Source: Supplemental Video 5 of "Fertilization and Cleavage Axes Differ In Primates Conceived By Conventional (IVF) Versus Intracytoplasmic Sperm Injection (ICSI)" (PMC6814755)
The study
The authors use multi-plane time-lapse microscopy and immunostaining of macaque and baboon eggs fertilized by conventional IVF or by intracytoplasmic sperm injection (ICSI, one sperm injected into the egg). They ask how the male and female pronuclei are positioned and what relates to the first cleavage plane. The polar bodies mark the animal pole.

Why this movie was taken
It is one of the ICSI examples used to study the first division. It shows a single cynomolgus macaque egg in Hoffman modulation contrast (x20 optics, transmitted light, no fluorescent marker), starting 3.5 h after sperm injection. Single panel, 14 frames; the original z-stacks were 5 µm apart, taken every 5-15 min for pronuclear stages and every 2 min in mitosis. Frame spacing in the movie is not known and may be uneven; no clock or scale bar is visible in the frames checked. Printed labels: Pb, polar body; decondensing sperm head; blue arrow, male pronucleus (MPn); pink arrow, female pronucleus (FPn); nucleus.

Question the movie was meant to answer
How do the two pronuclei lie relative to each other and the cortex, and where does any cleavage furrow start and run relative to them and the polar bodies?

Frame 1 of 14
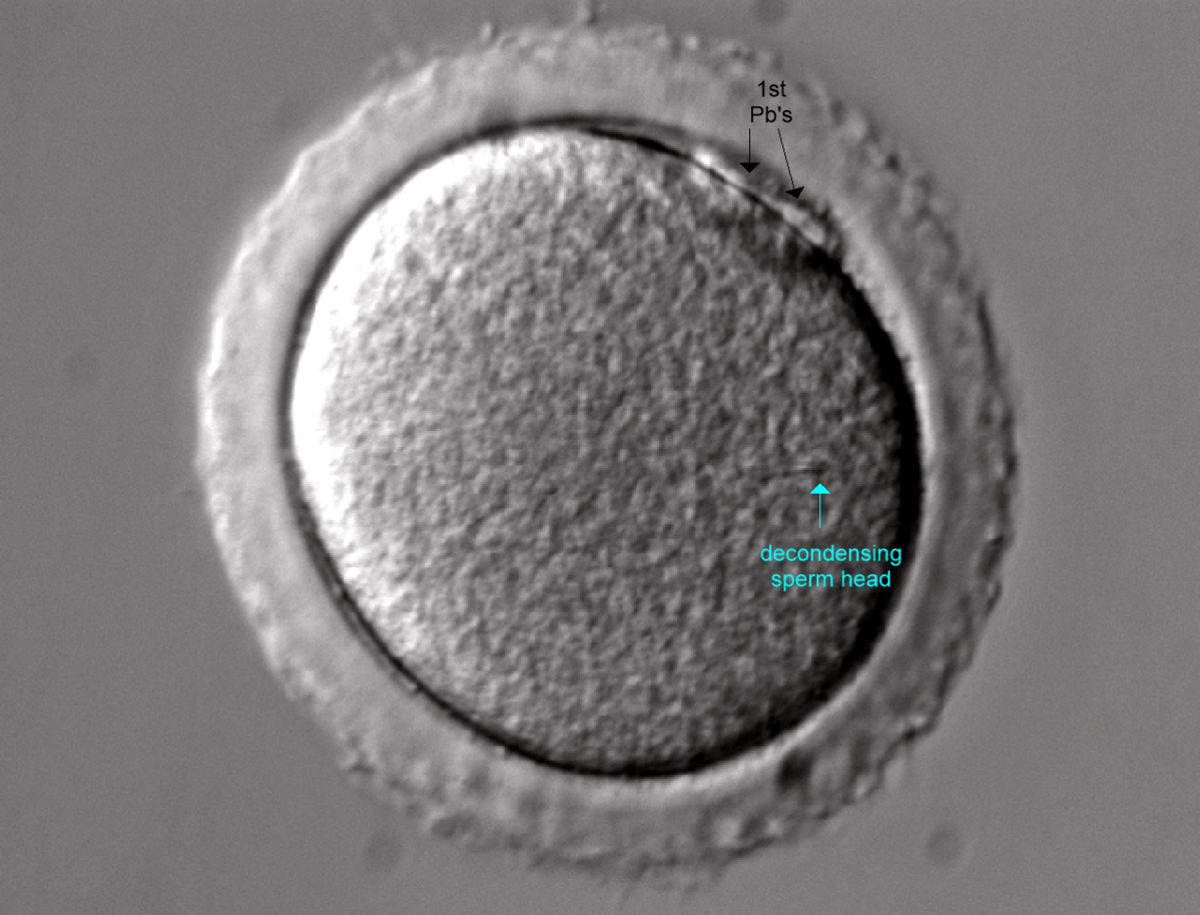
This macaque egg has just been handed a sperm nucleus and is beginning to remodel it, the step that must come before two pronuclei can form. The egg fills most of the space inside its thick glycoprotein coat, the zona pellucida, and the first polar body, apparently in two pieces, lies flattened in the narrow perivitelline gap and marks the animal pole. The sperm was injected, so it bypassed zona binding and membrane fusion. Its labelled head, still small and faint, sits in the cytoplasm about a third of the egg's radius from the cortex and roughly 60° around from the polar body.

In mammalian eggs generally, sperm factors trigger calcium oscillations, the egg finishes meiosis II and releases a second polar body, and protamines are exchanged for histones as the sperm chromatin swells. In primates the sperm also brings the centriole that organises a microtubule aster, which helps bring the pronuclei together.

Here no pronucleus is visible and only first polar body material is labelled, so meiosis II is probably unfinished, though a second polar body could lie out of focus. The evenly granular cytoplasm and unindented cortex give no hint of a cleavage plane. The movie will test how pronuclear position relates to that plane.

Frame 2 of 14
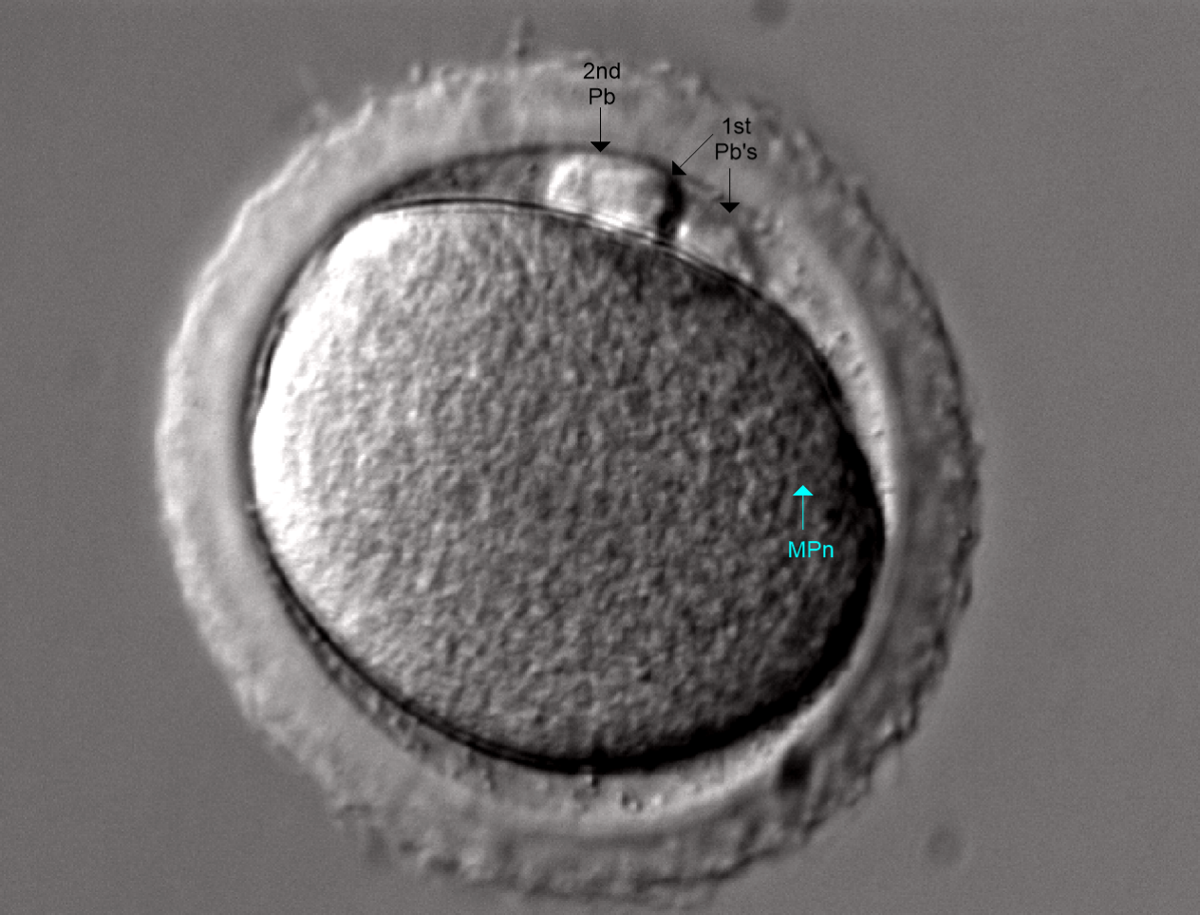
The egg has finished meiosis II: a broad, box-shaped second polar body, squeezed under the zona, now sits beside the first polar body fragments. This fits the earlier guess that meiosis was unfinished. One set of maternal chromatids has thus been discarded, and the set left in the egg should form the female pronucleus, probably near this pole, though none is visible or labelled yet.

The egg has also drawn away from the zona, flattening beneath the polar bodies and becoming oval: its extent across the polar body region has fallen by roughly an eighth while its width is unchanged, so the perivitelline space is wider there and on the opposite side. In activated mammalian eggs, cortical actomyosin contraction and some volume loss accompany polar body extrusion, and cortical granule release adds material to this space; any of these could contribute here.

The sperm chromatin is now labelled as the male pronucleus, implying that a nuclear envelope has formed, but its outline is barely resolvable. It remains off-centre near the same side cortex, well away from the polar bodies, so centring has not visibly begun. No cleavage furrow is present; the flattening is broad.

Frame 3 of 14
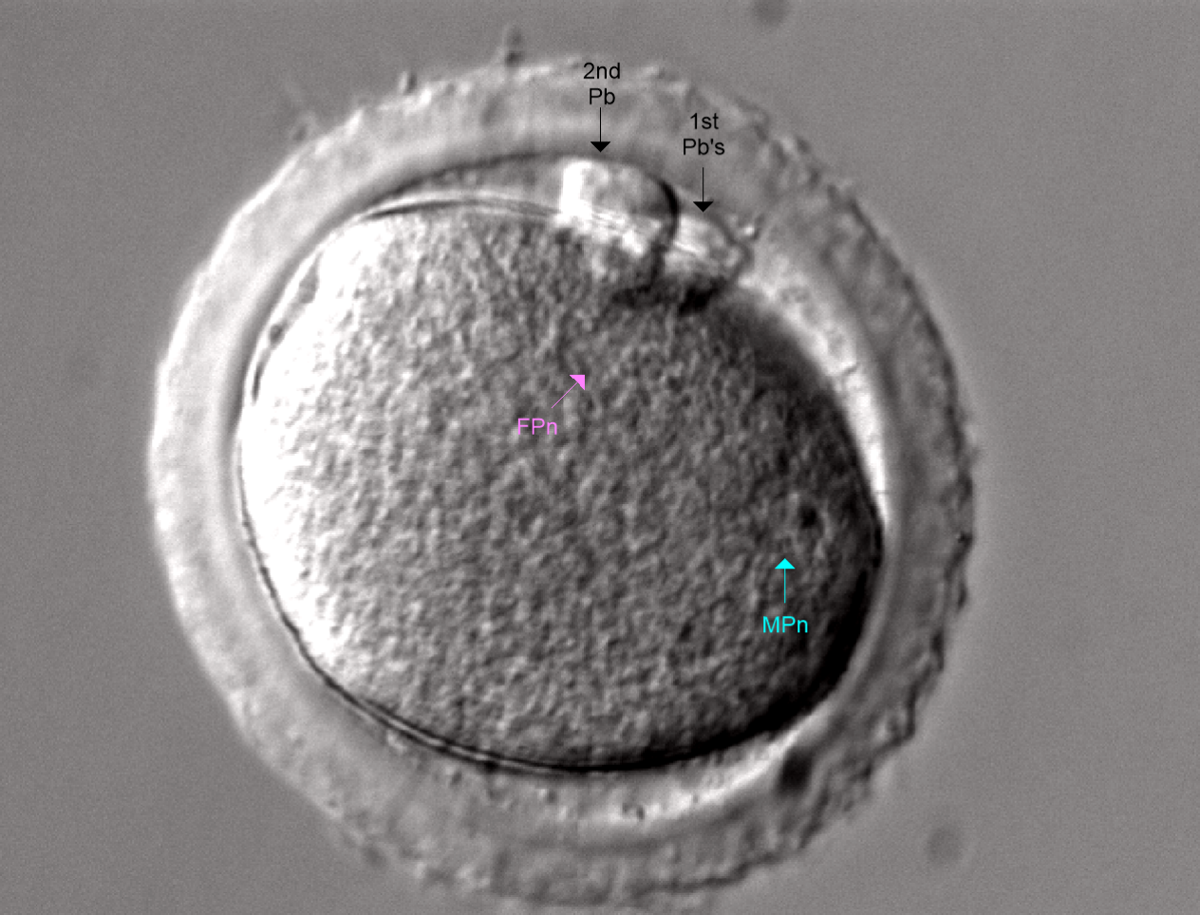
The egg now holds both parental genomes as separate pronuclei: the maternal chromatids left after meiosis II are labelled as the female pronucleus. It lies beneath the polar bodies, where the meiotic spindle would have left its chromatin, but already about a fifth of an egg diameter inside the cortex. Its outline barely stands out from the granular cytoplasm, so its position rests mainly on the arrow.

The male pronucleus is easier to recognise, because it contains a small round body, shaded dark on one side, that is probably a nucleolar precursor body. This suggests continued nuclear assembly and growth, but it still sits near the side cortex, roughly 40% of an egg diameter from its partner. The female has therefore probably begun moving inward first. In rhesus zygotes the female pronucleus travels to the male along microtubules of the sperm aster, and dynein helps unite the parental genomes in other mammals (PMC13300789); that would fit, but no aster is visible here. The cortex shows no cleavage furrow.

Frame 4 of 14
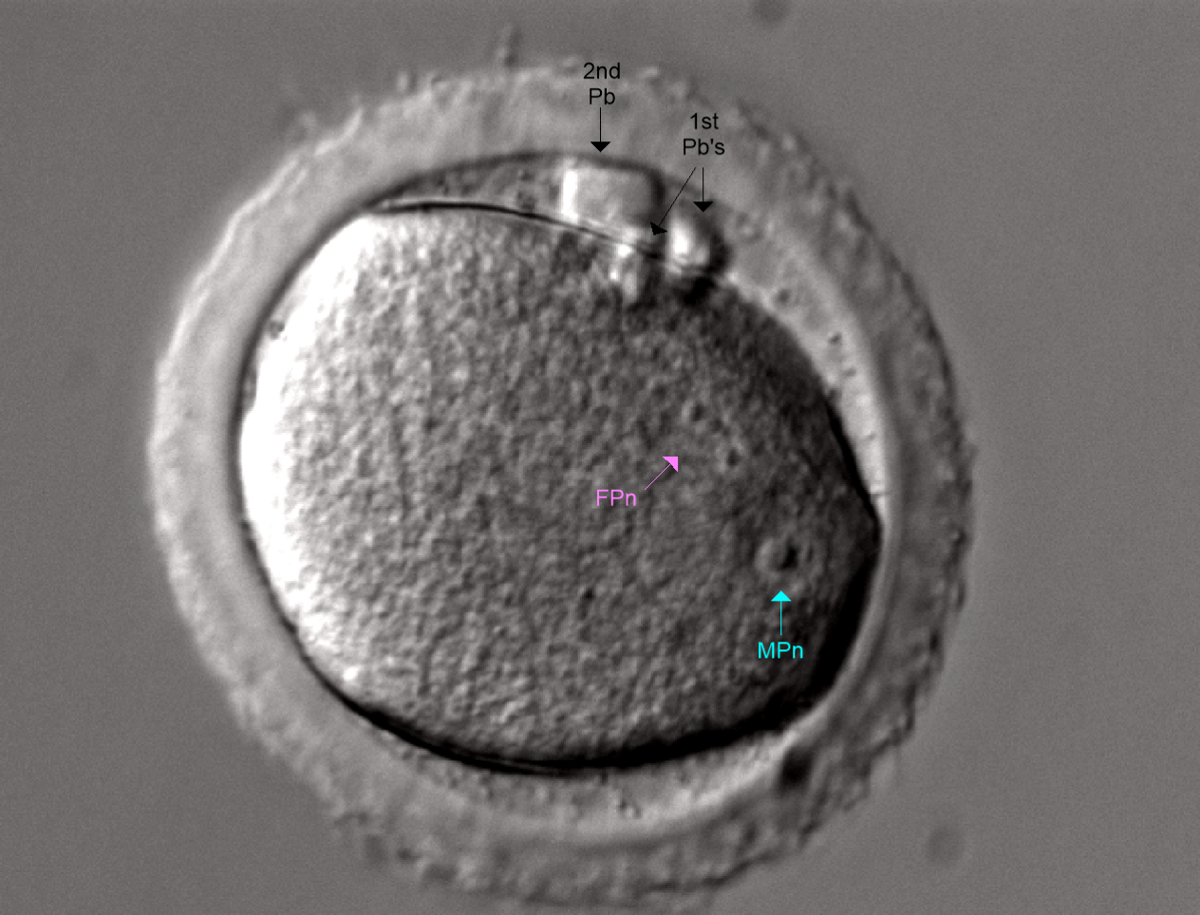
The female pronucleus is now travelling toward the male. It has shifted by roughly a fifth of an egg diameter, away from its place beneath the polar bodies, and the gap between the two has roughly halved. The male has moved only slightly, still near the side cortex, so the female is doing most of the travelling and they are set to meet off-centre. This strengthens the earlier idea that a sperm-derived aster captures the female pronucleus and dynein carries it inward along microtubules, though the microtubules themselves are unseen.

Both nuclei are probably still growing by chromatin decondensation and nuclear import. The male's most obvious feature is one large round body, about 7% of an egg diameter across and probably a single nucleolar precursor body, inside a fainter, wider pronucleus. The female shows smaller separate ones, two of them clear, so the parental nuclei seem to be assembling their nucleolar precursors differently, though focus may contribute.

The cortex nearest the male looks more angular, perhaps from local cortical tension or contact with the zona. It is not a furrow. The first polar body is now labelled as two pieces, confirming the initial reading.

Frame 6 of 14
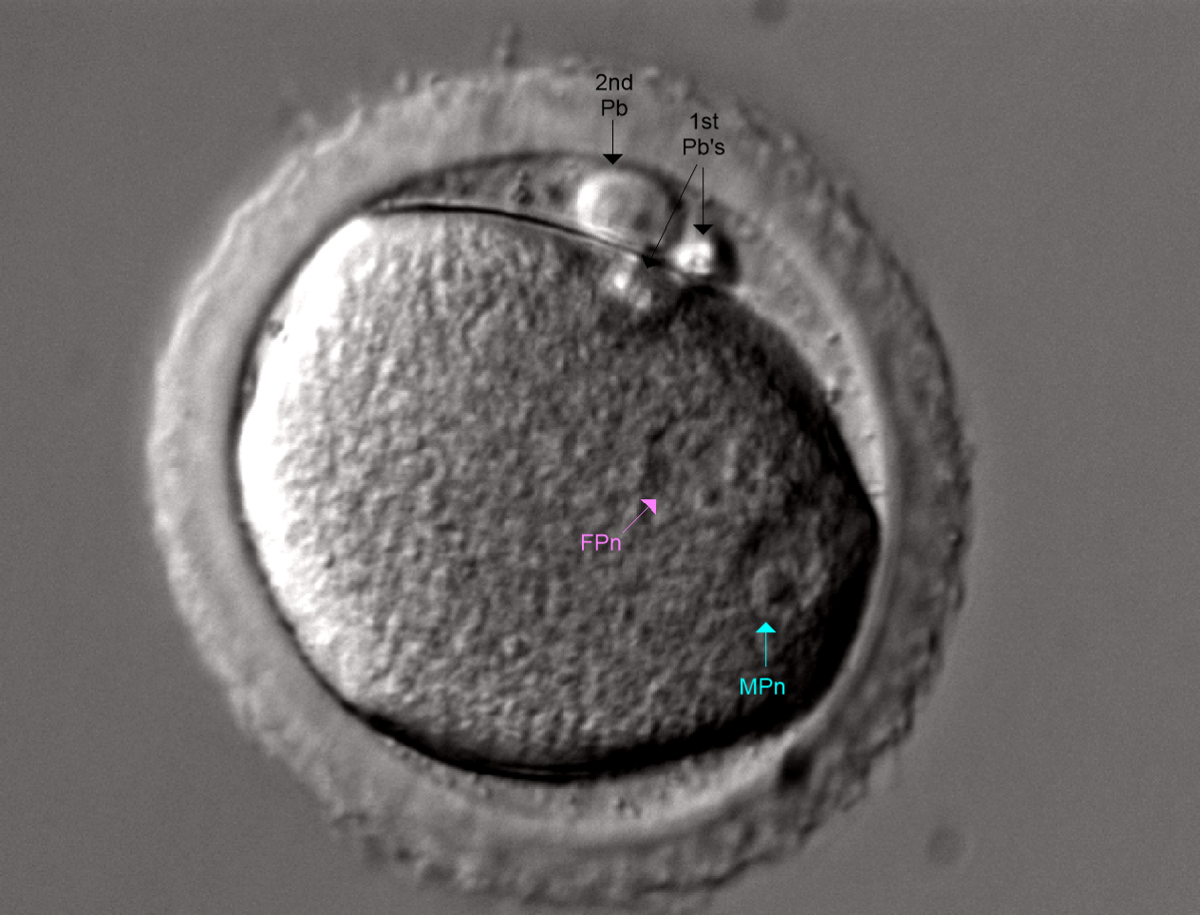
The two pronuclei are now moving as a loosely coupled pair, both shifting about 5-7% of an egg diameter away from the polar bodies. Their separation has changed little since the female's earlier rapid approach: the labels show almost no change, and the faint outlines suggest a small closing, from about 22% to 18% of an egg diameter. The male, nearly stationary before, has moved roughly as far as the female and is still nearer the side cortex than the egg's centre. One shared microtubule array, growing from the sperm centrosome, could carry both, but slow cytoplasmic flow or a slight roll of the egg would look similar.

The female pronucleus seems larger, with a partly visible rim and a dark spot inside, probably a nucleolar precursor body. Nuclear import and chromatin decondensation would swell it this way, and such growth narrows the space between the two envelopes even without travel. Its faint outline makes this tentative, and the envelopes are not clearly touching.

The second polar body has rounded up from a boxy shape, as a small cell does when its own cortical tension prevails, probably because it is less squeezed between egg and zona. The egg's angular cortex persists and no furrow has begun.

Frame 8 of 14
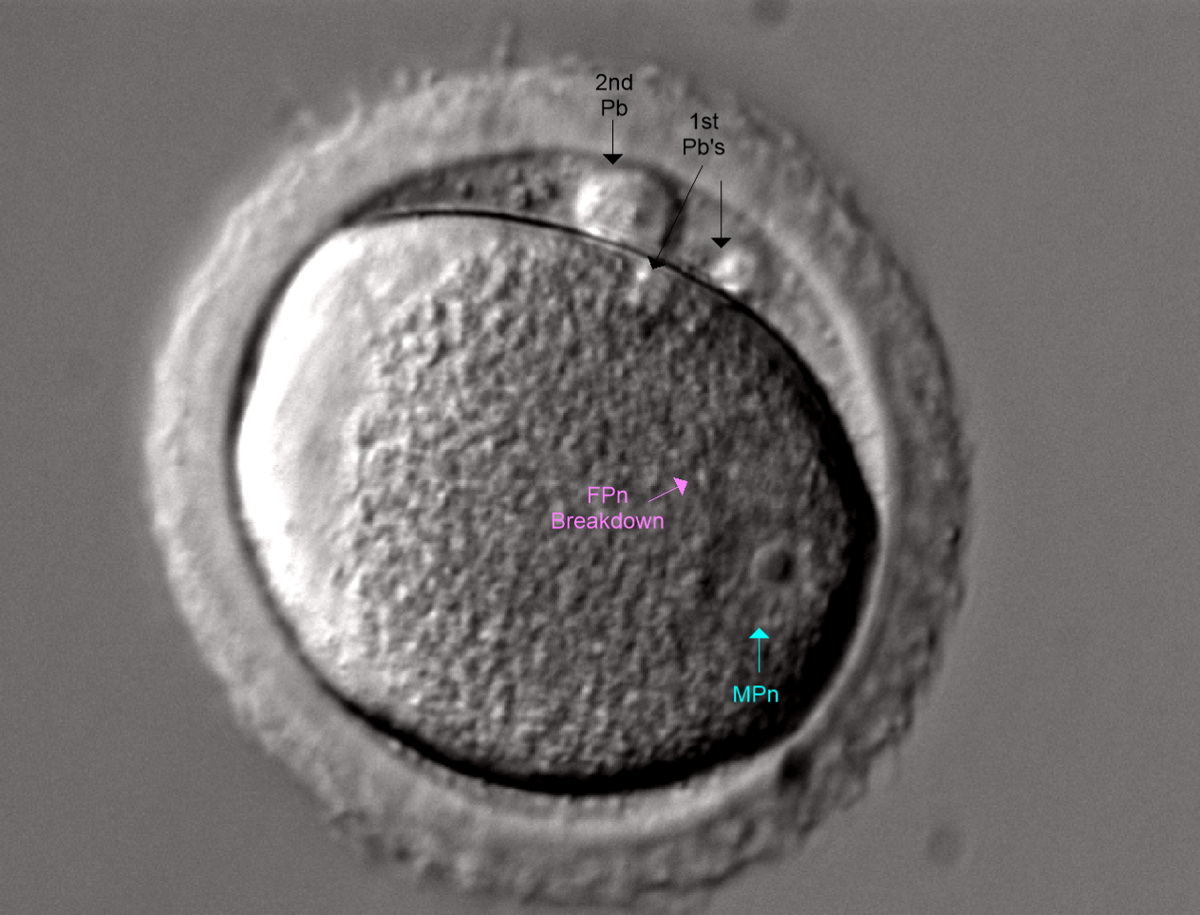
The pronuclei became close neighbours beside the side cortex, and the egg is now entering mitosis, with the female breaking down first. Just before breakdown they lay side by side along the cortex rather than one behind the other: the male's centre was about 12% and the female's about 19% of an egg diameter from the nearest cortex, so their common axis was closer to parallel with the cortex than to a radius. The female then held a cluster of round bodies, probably nucleolar precursors, and the male a single large one.

The female's cluster has now vanished, leaving a featureless patch at the breakdown label, while the male keeps its sharp round body. In mitotic entry generally, CDK1–cyclin B disassembles lamins and nuclear pores and dissolves nucleoli. The two genomes seem slightly out of step here, though a focus shift could exaggerate this.

Granules have also withdrawn from the cortex opposite the pronuclei, leaving a clear crescent that has widened to about 16% of an egg diameter. In human zygotes a similar halo is taken as a sign of organelles moving along microtubules, and in one reported example it began opposite the male pronucleus (PMC8620661), which would fit this lopsided clearing.

The pronuclear region remains near the side cortex, so mitosis is beginning off-centre; no furrow is present.

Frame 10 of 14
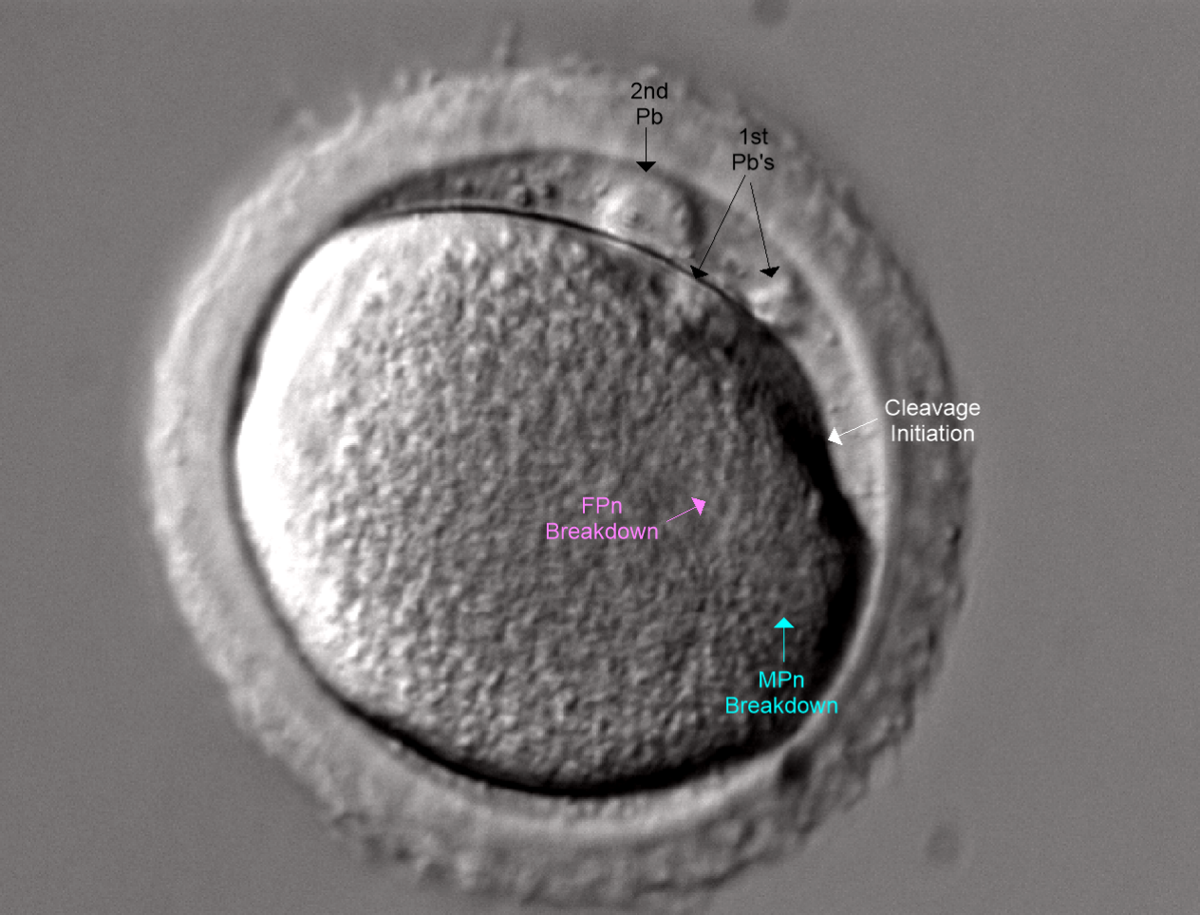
The egg has moved through mitosis into cytokinesis. The male pronucleus broke down after the female, its round body gone, so the two genomes entered mitosis slightly out of step; in bovine zygotes such a lag is common and lasts only minutes (PMC8563290). The first furrow is now starting as a shallow dip in the side cortex overlying the former pronuclei, between the polar bodies and the angular corner. It lies 60-70° around from the second polar body, so it does not begin at the polar body site, and the opposite cortex is still smooth. Both former pronuclei lay within about a quarter of an egg diameter of the dip. In this view it is in line with the female's former site and 20-30° around from the male's, so the start cannot be assigned to the male alone.

In animal cells, spindle midzone and astral microtubules activate RhoA, which assembles an actomyosin ring. An off-centre spindle would probably signal the near cortex first, explaining this one-sided start, but no spindle or chromosomes are visible.

Granules have partly respread into the clear crescent, which has narrowed by almost half, probably as microtubules reorganised at mitosis. The polar bodies have shifted slightly toward the furrow; cortical flow could carry them, as could a small roll of the egg.

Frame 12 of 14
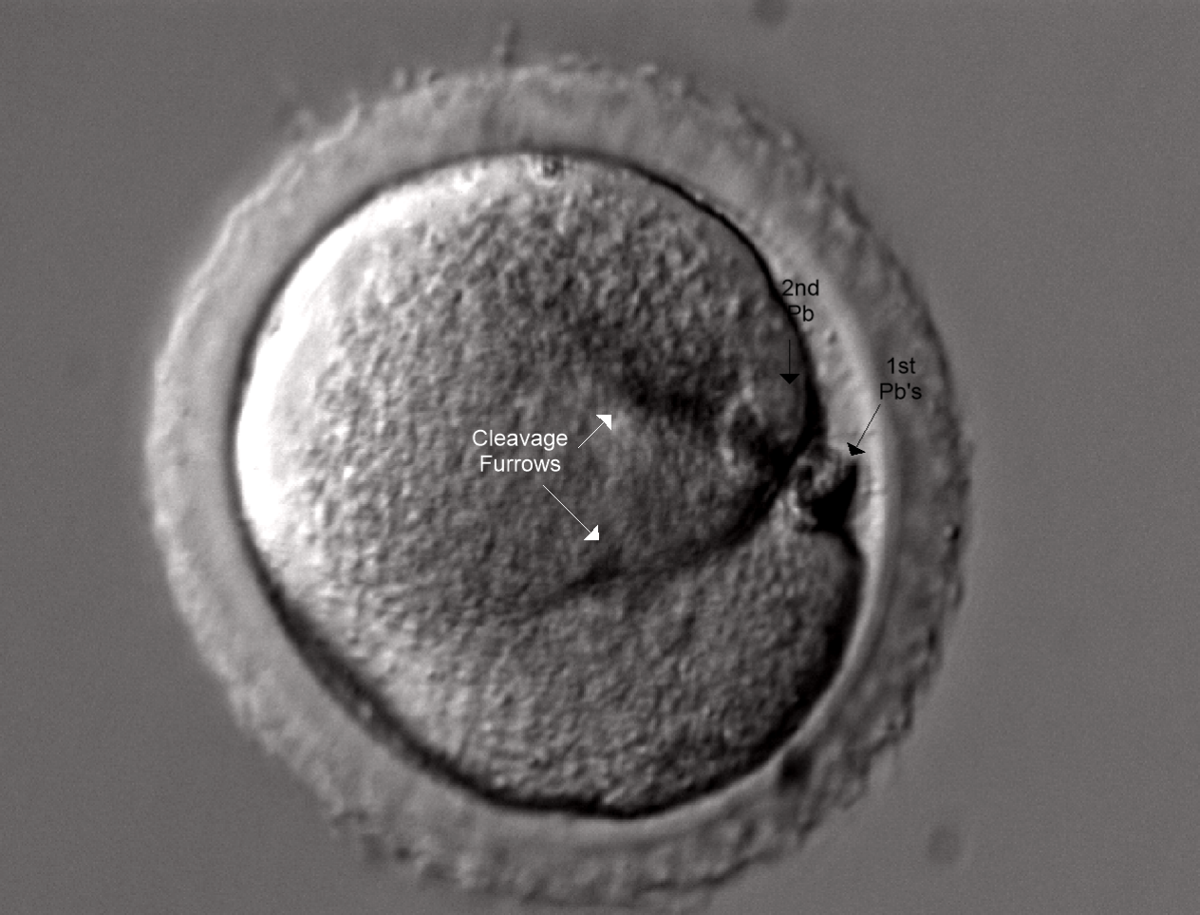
The zygote's cytokinesis has become strongly one-sided: the side-cortex dip first deepened into a sharp notch, then extended inward as two diverging furrow lines enclosing a wedge of cytoplasm. The line farther from the old polar body site passes roughly between the former pronuclear sites, almost at right angles to the axis that joined them, though cytoplasm may have shifted. The simplest reading is one furrow whose plane is tilted to the line of sight, so that its edges at two depths appear as two lines; a rhesus egg from the same study shows two such arcs in an ordinary division into two cells. A multipolar spindle dividing the egg into three could look similar. No spindle is visible, and neither line clearly reaches the opposite cortex.

The polar bodies have swept some 45-50° along the egg surface into the furrow mouth, while the furrow and the angular corner stayed almost in place. This argues against the whole-egg roll I offered earlier and favours cortical flow, probably drawn by actomyosin contraction in the furrow. The polar bodies therefore came to the furrow rather than marking where it began. Meanwhile the cytoplasm beneath their old site has bulged outward to fill the perivitelline gap, as constriction rounds up that part of the egg, and this bulging could also have pushed them.

